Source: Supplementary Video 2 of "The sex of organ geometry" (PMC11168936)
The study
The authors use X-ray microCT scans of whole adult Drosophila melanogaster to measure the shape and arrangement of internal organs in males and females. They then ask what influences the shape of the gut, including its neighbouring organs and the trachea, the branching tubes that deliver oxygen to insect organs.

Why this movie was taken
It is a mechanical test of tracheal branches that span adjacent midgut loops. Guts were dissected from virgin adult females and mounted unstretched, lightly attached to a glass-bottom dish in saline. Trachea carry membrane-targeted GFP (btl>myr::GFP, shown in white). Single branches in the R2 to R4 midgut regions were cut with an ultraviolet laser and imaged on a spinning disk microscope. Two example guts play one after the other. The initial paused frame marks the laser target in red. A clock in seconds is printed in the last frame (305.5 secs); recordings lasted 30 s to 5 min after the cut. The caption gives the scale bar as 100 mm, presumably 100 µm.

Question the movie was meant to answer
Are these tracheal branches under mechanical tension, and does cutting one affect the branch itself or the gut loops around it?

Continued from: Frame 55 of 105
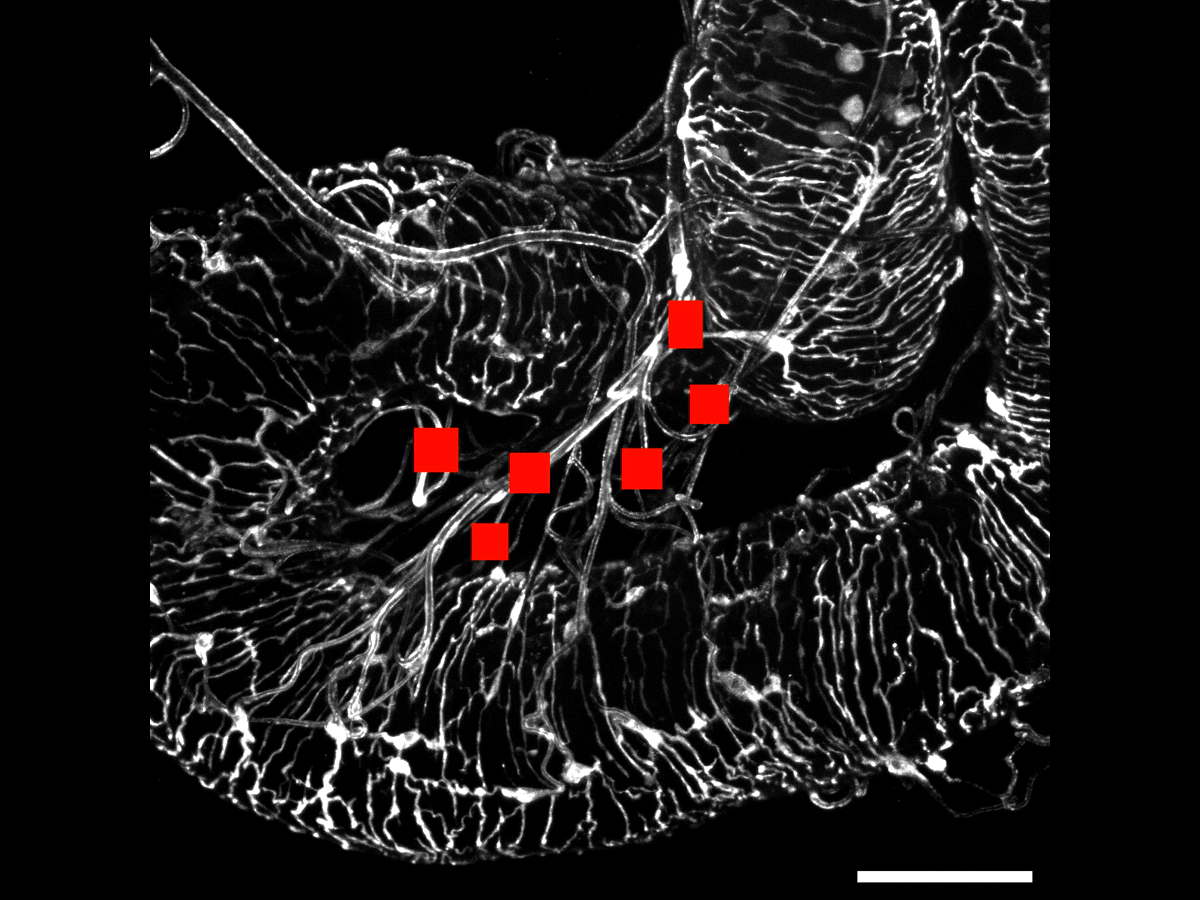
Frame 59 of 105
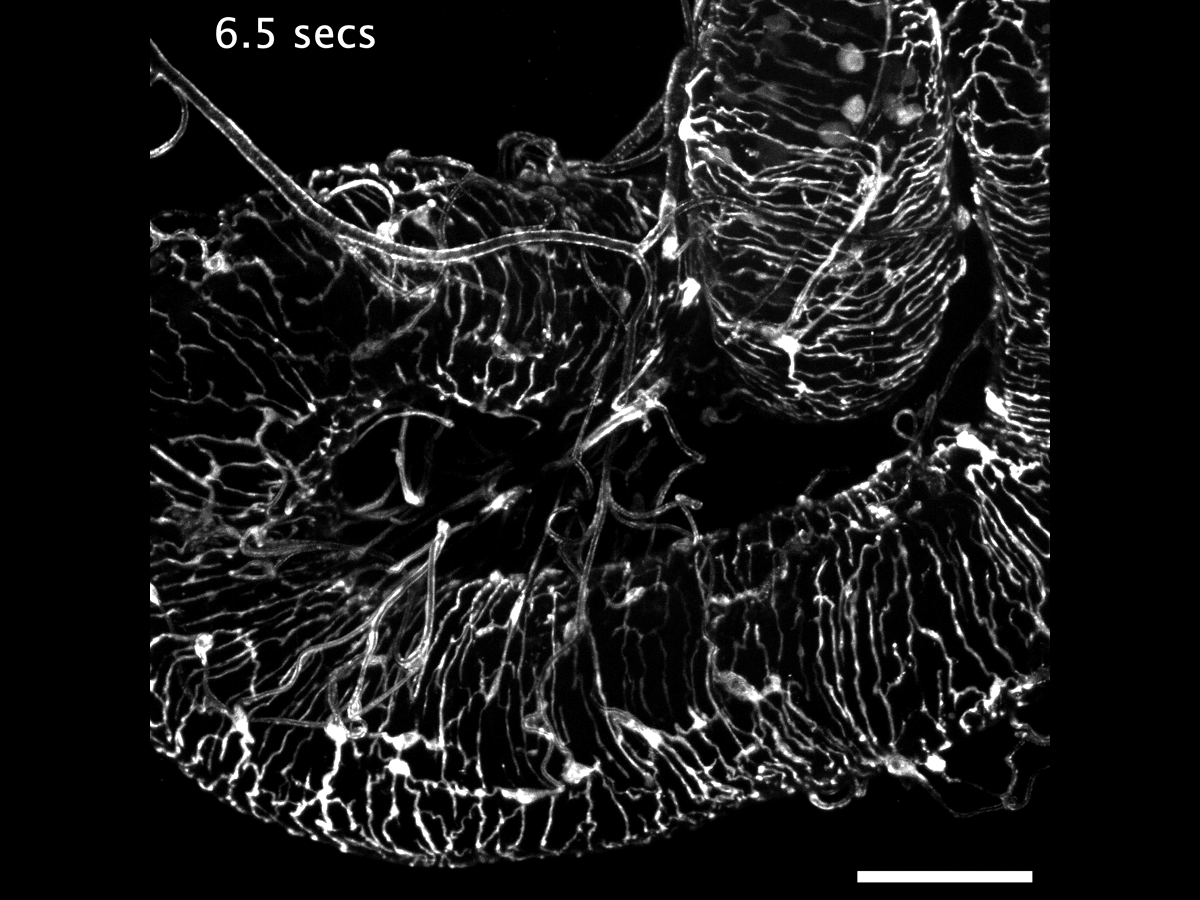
Cutting the bundle releases its stored tension, and part of the gut moves with it. Within 6.5 s most of the long tubes have parted, and a stump on the lower loop ends bluntly about 40 µm beyond its target, drawn back toward its fan of branches. The segment between the cuts survives as a frayed piece that stops 10–20 µm short of the targets on either side, so it has shortened by elasticity in the tube wall rather than by loops pulling it.

Near the uppermost cut, the bright body at the trunk's end has broken in two, and the short branch to the star-shaped cell has lost its link. That cell shifts about 3.4 µm away from the severed bundle. The surrounding mesh goes with it by about 3 µm, and the loop's far margin by about 2 µm, while the large trunk and most of the facing loop move less than about half a micrometre. Cell and mesh moving together is what a pull carried into the gut wall predicts, so these branches probably held this bend under a sideways load, although injury to the cut-facing side could also displace it.

The near edge of the loop on the other side of the bundle shifts about 1 µm toward the cut rather than away, so the two loops do not simply spring apart. The movement is local and far smaller than the recoil of the tubes.

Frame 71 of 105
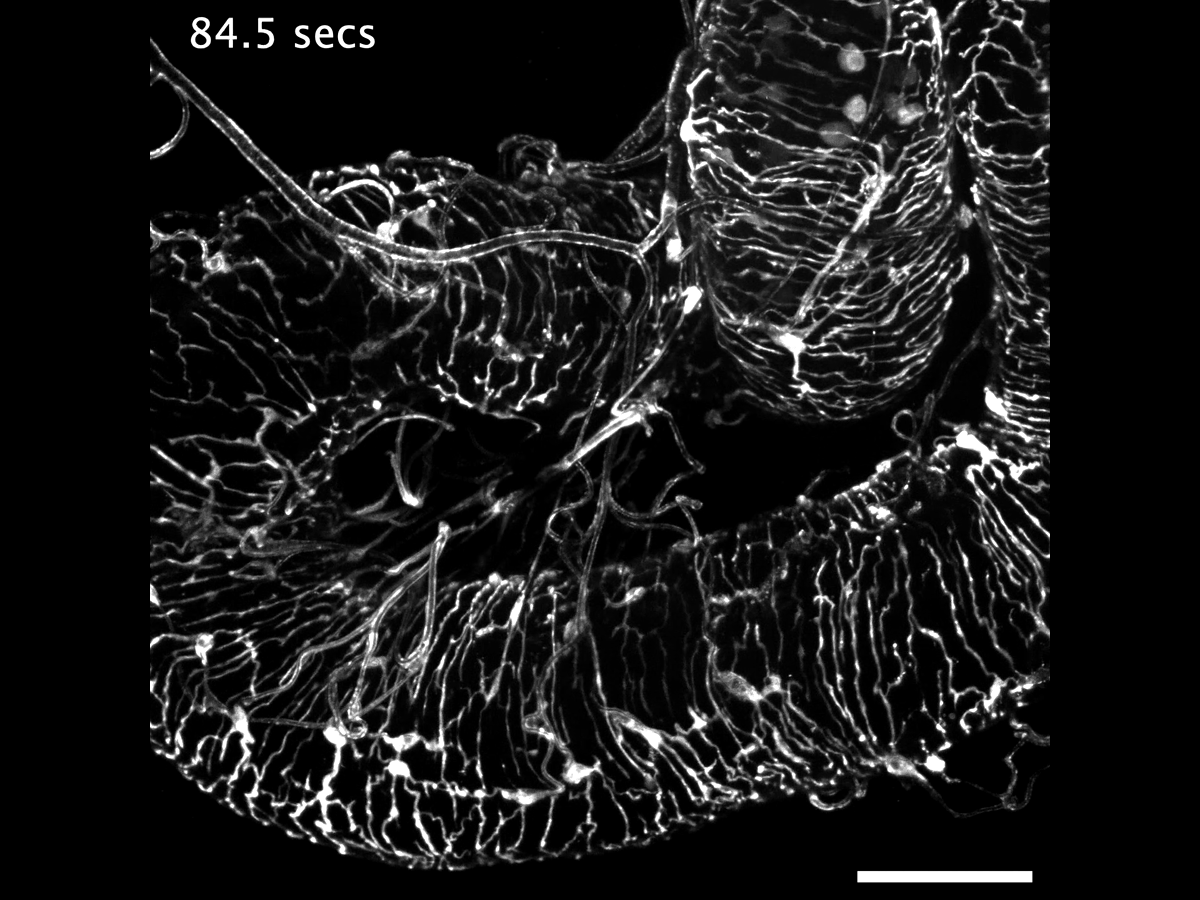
The bend of the gut loop beside the uppermost cuts keeps creeping after the tubes' fast recoil. From 6.5 to 84.5 s its star-shaped cell moves about 2.5 µm farther from the severed bundle, and the mesh around it and the loop's far margin move 2–2.7 µm the same way. The large trunk and the facing loop's near surface move less than about 0.2 µm, so drift of the whole sample is excluded. The movement is smooth and slows with time, as expected of viscoelastic relaxation of the gut wall after losing a load. Fading muscle tone or swelling of laser-injured tissue could do the same.

The released tracheal branches also settle: the stumps on the lower loop ease about 1–2 µm and the middle segment's upper end sinks about 3 µm away from the uppermost cut. Between this segment and the lower half of the broken bright body, a thin tube fills in from both ends along its original path and is continuous by 84.5 s. It was probably bleached rather than cut, with labelled membrane spreading back along it, although refocusing could contribute; regrowth this fast is unlikely. The uppermost site was then only partly severed, so one thin link may still hold there.

The bend moves mainly sideways, so its distance to the facing loop hardly changes.

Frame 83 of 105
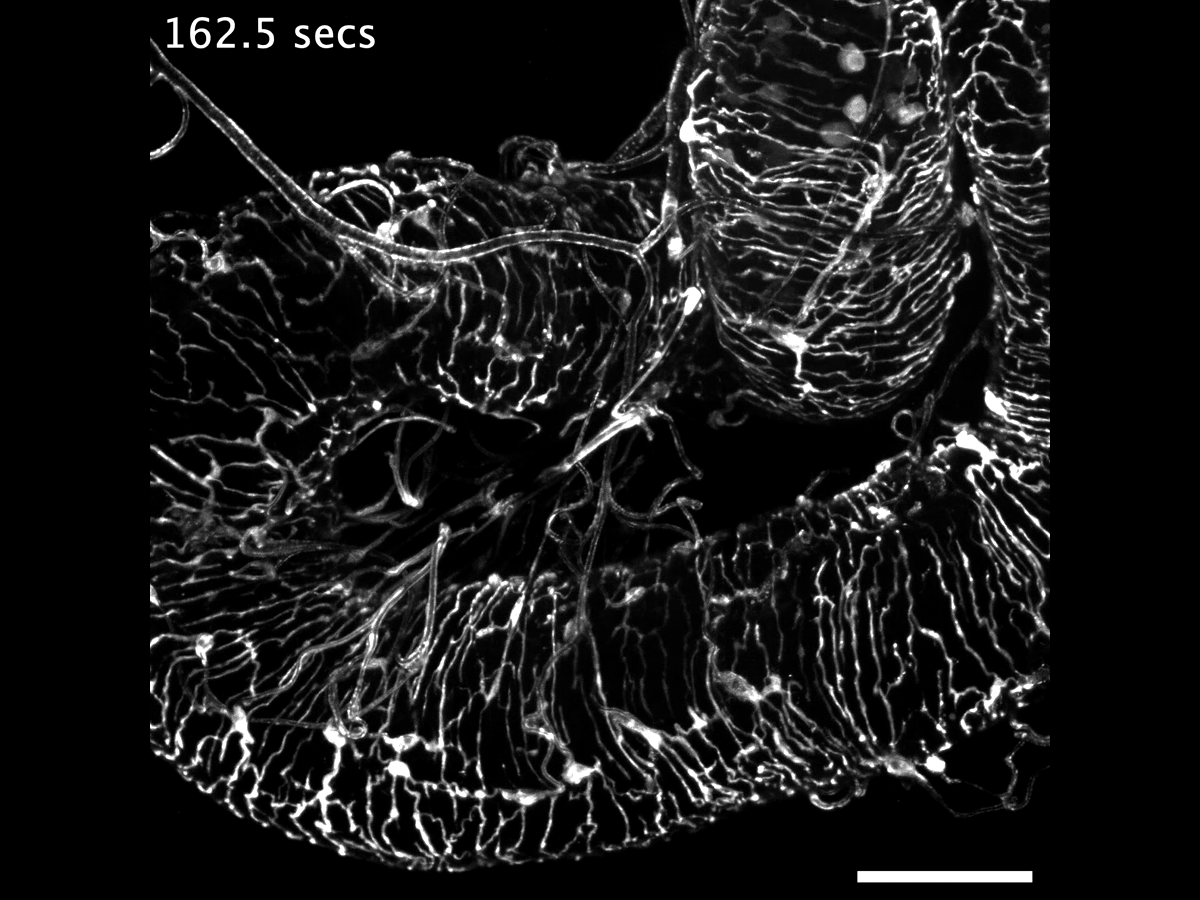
The gut loop's bend is still creeping away from the severed tracheal branches, only more slowly. From 84.5 to 162.5 s its star-shaped cell moves about 1.5 µm farther, at roughly 1.1 µm per minute against 1.9 in the previous interval. The mesh around it and the loop's far margin move by a similar amount, while the large trunk and the facing loop's near surface stay fixed to within about 0.1 µm. A decelerating movement shared across the bend fits a viscoelastic gut wall settling toward a new force balance, although swelling after laser injury could also slow in this way.

The cut tubes are close to rest: the stump on the lower loop eases about 1 µm and the middle segment's upper end a little under 2 µm. Most of the tubes' stored tension was therefore released in the first seconds.

A few fine branches on the bend's cut-facing side become easier to follow, perhaps because the wall has turned slightly into focus; regrowth this fast is unlikely. The distance to the facing loop does not widen, so the wall's stiffness and its remaining attachments probably limit the movement to a local, sideways shift.

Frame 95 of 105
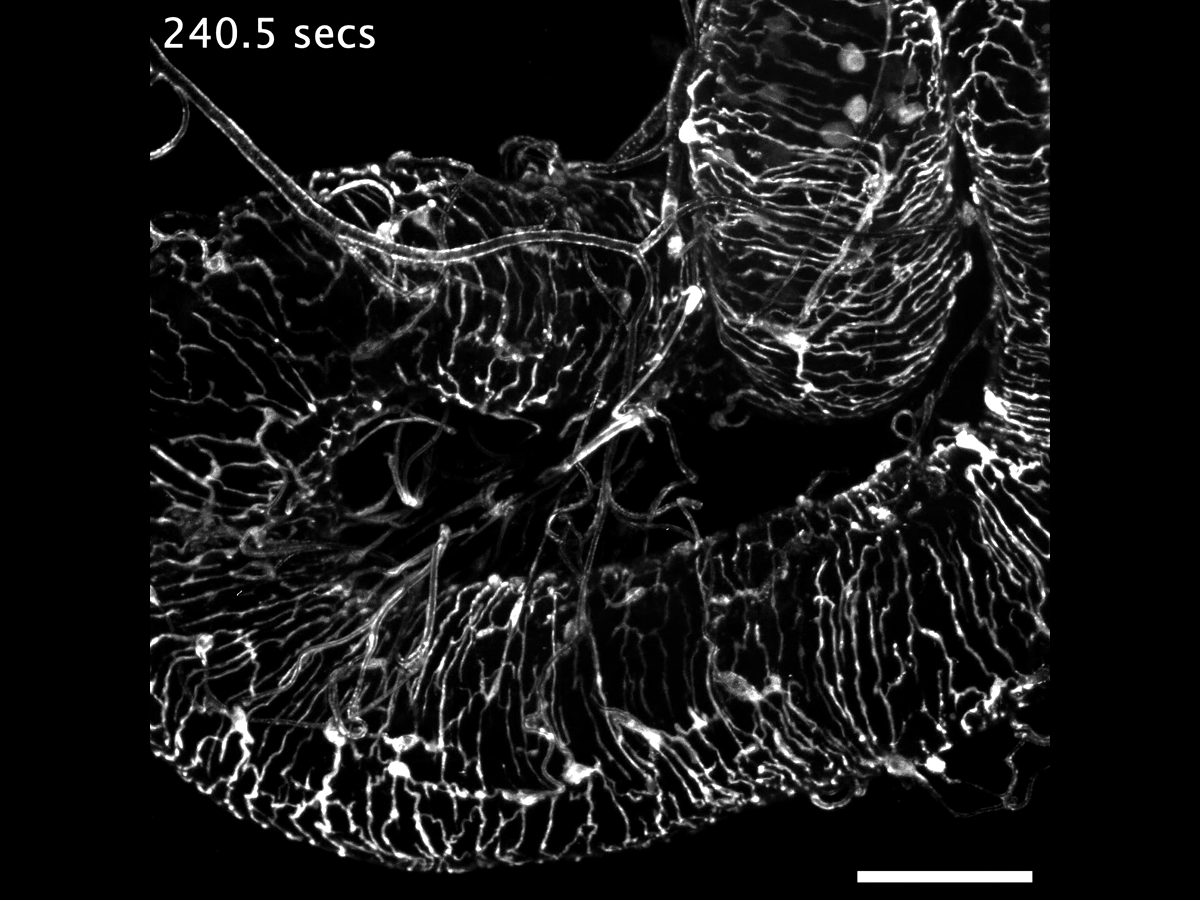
The gut loop's bend continues to relax, now at a pace too slow to notice by eye. From 162.5 to 240.5 s its star-shaped cell and the neighbouring mesh move about 1 µm farther from the severed tracheal branches, roughly 0.7–0.8 µm per minute, while the large trunk and the facing loop's near surface stay within 0.1 µm. The stumps on the lower loop and the frayed middle segment shift by about 1 µm or less, so the tubes have almost settled. A loose tube end in the gap shifts by a few micrometres at most, probably drifting in the saline.

A wall that yields quickly at first, then ever more slowly, fits viscoelastic relaxation toward a new force balance, but injury swelling that is levelling off would look the same. The wall does not spring back, and no contraction wave distorts the circumferential branches, so visceral muscle appears quiet at this sampling of one frame every 6.5 s. The remaining attachments and the wall's stiffness are probably enough to hold the loops together.

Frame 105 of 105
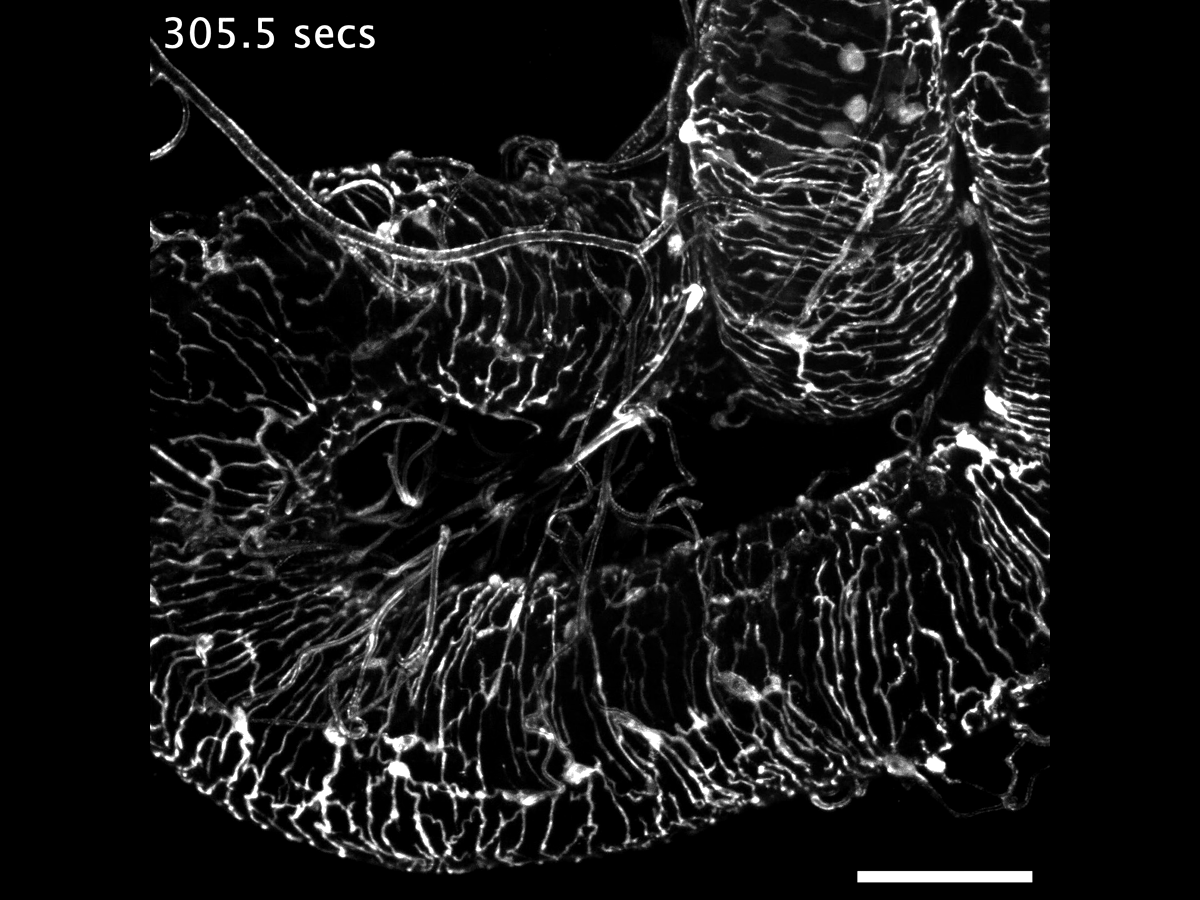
The severed tracheal branches are at mechanical rest, and the loop bend is approaching it. From 240.5 to 305.5 s the stumps and the frayed middle segment stay put to within about 1 µm, while the star-shaped cell moves another 0.5 µm away, close to the limit of what can be judged. Its total shift is now about 9 µm, against about 0.4 µm for the large trunk. The slowing course follows an exponential approach with a time constant of roughly three minutes, so the recording probably ends just before the new balance is reached. The bend has not returned toward the cut. Injury swelling remains possible without a sham cut.

Together, the two guts show that these crossing branches carry tension, released mainly before the first frame after the cut. The effect on the loops differs: none visible in the first gut, and a local, sideways shift in the second, where several branches were cut. Tracheal tethers probably share the work of holding loops together with the gut wall's stiffness and other attachments. Dissection and the dish may hide part of their role, since the body wall and neighbouring organs no longer confine the loops.

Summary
Tracheal tubes supply oxygen to the midgut. Some also cross between loops, anchored by their branches in the gut wall, so they can carry load as tethers. In the first gut, a nearly straight, forked branch was intact at 0 s. By 19.75 s its ends lay about 160 µm apart. The laser target spans about 100 µm of that, so roughly 55–60 µm is recoil, and the lower stump had hooked over. The upper stump then slid back about 8 µm more, with fading speed, while the loops kept their positions. The second gut was targeted at six sites in and around a branch bundle. By 6.5 s most tubes had parted and a stump had drawn back about 40 µm beyond its target; one thin tube at the uppermost site probably survived, bleached. The loop bend beside the uppermost cuts shifted about 3.4 µm away by 6.5 s and about 9 µm by 305.5 s, slowing throughout with a time constant of roughly three minutes. Quick release with a small fading tail fits passive elasticity, probably of the cuticle-lined wall, better than active contraction. The slower bend movement may be viscoelastic relaxation of the gut wall.

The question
The movie answers this partly. It shows clearly that the cut branches were under tension: stumps recoil beyond the targets, bend and stay apart (frames 21 to 22; frames 55 to 59). Recoil speed and force are unknown because release fell between frames. The effect on the gut is less certain. The first gut shows no visible loop movement (frames 22 to 37). In the second, the bend's star-shaped cell, mesh and far margin shift together away from the cuts (frames 55 to 59), and continue ever more slowly to frame 105, while the large trunk and the facing loop's near surface stay almost fixed. This suggests that tethers bear some load between loops, but laser injury, swelling or muscle relaxation could contribute, and the near edge of the loop on the other side of the bundle moves 2–3 µm toward the cuts rather than away. There is no sham cut, the 0 s images are the paused ones, so there is no live baseline before either cut, and attachment to the dish may limit movement.

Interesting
First, coiled branches lie beside straight ones in the second gut (frame 48). Coils may be slack reserve that becomes load-bearing only when loops separate or the gut fills. I am confident of the shapes, less so of the function. Cutting each type separately with millisecond imaging, in empty and fed guts, would test this.

Second, fine branches run circumferentially on the second gut, but form polygonal meshes on part of the first gut's lower loop (frames 11 and 48). Circular muscle may guide the former, while the meshes could reflect another region or wall state. The difference is clear in these views, but its cause is a guess. Muscle and regional markers across many guts would show whether the patterns correspond.

Third, the star-shaped cell, probably a terminal cell, and the mesh around it move together with the loop bend once its link is cut (frames 55 to 105). It may spread branch tension into the wall. I am confident of the shared movement, but only moderately of the cause. Tracking wall markers after branch cuts and nearby sham cuts would test it.

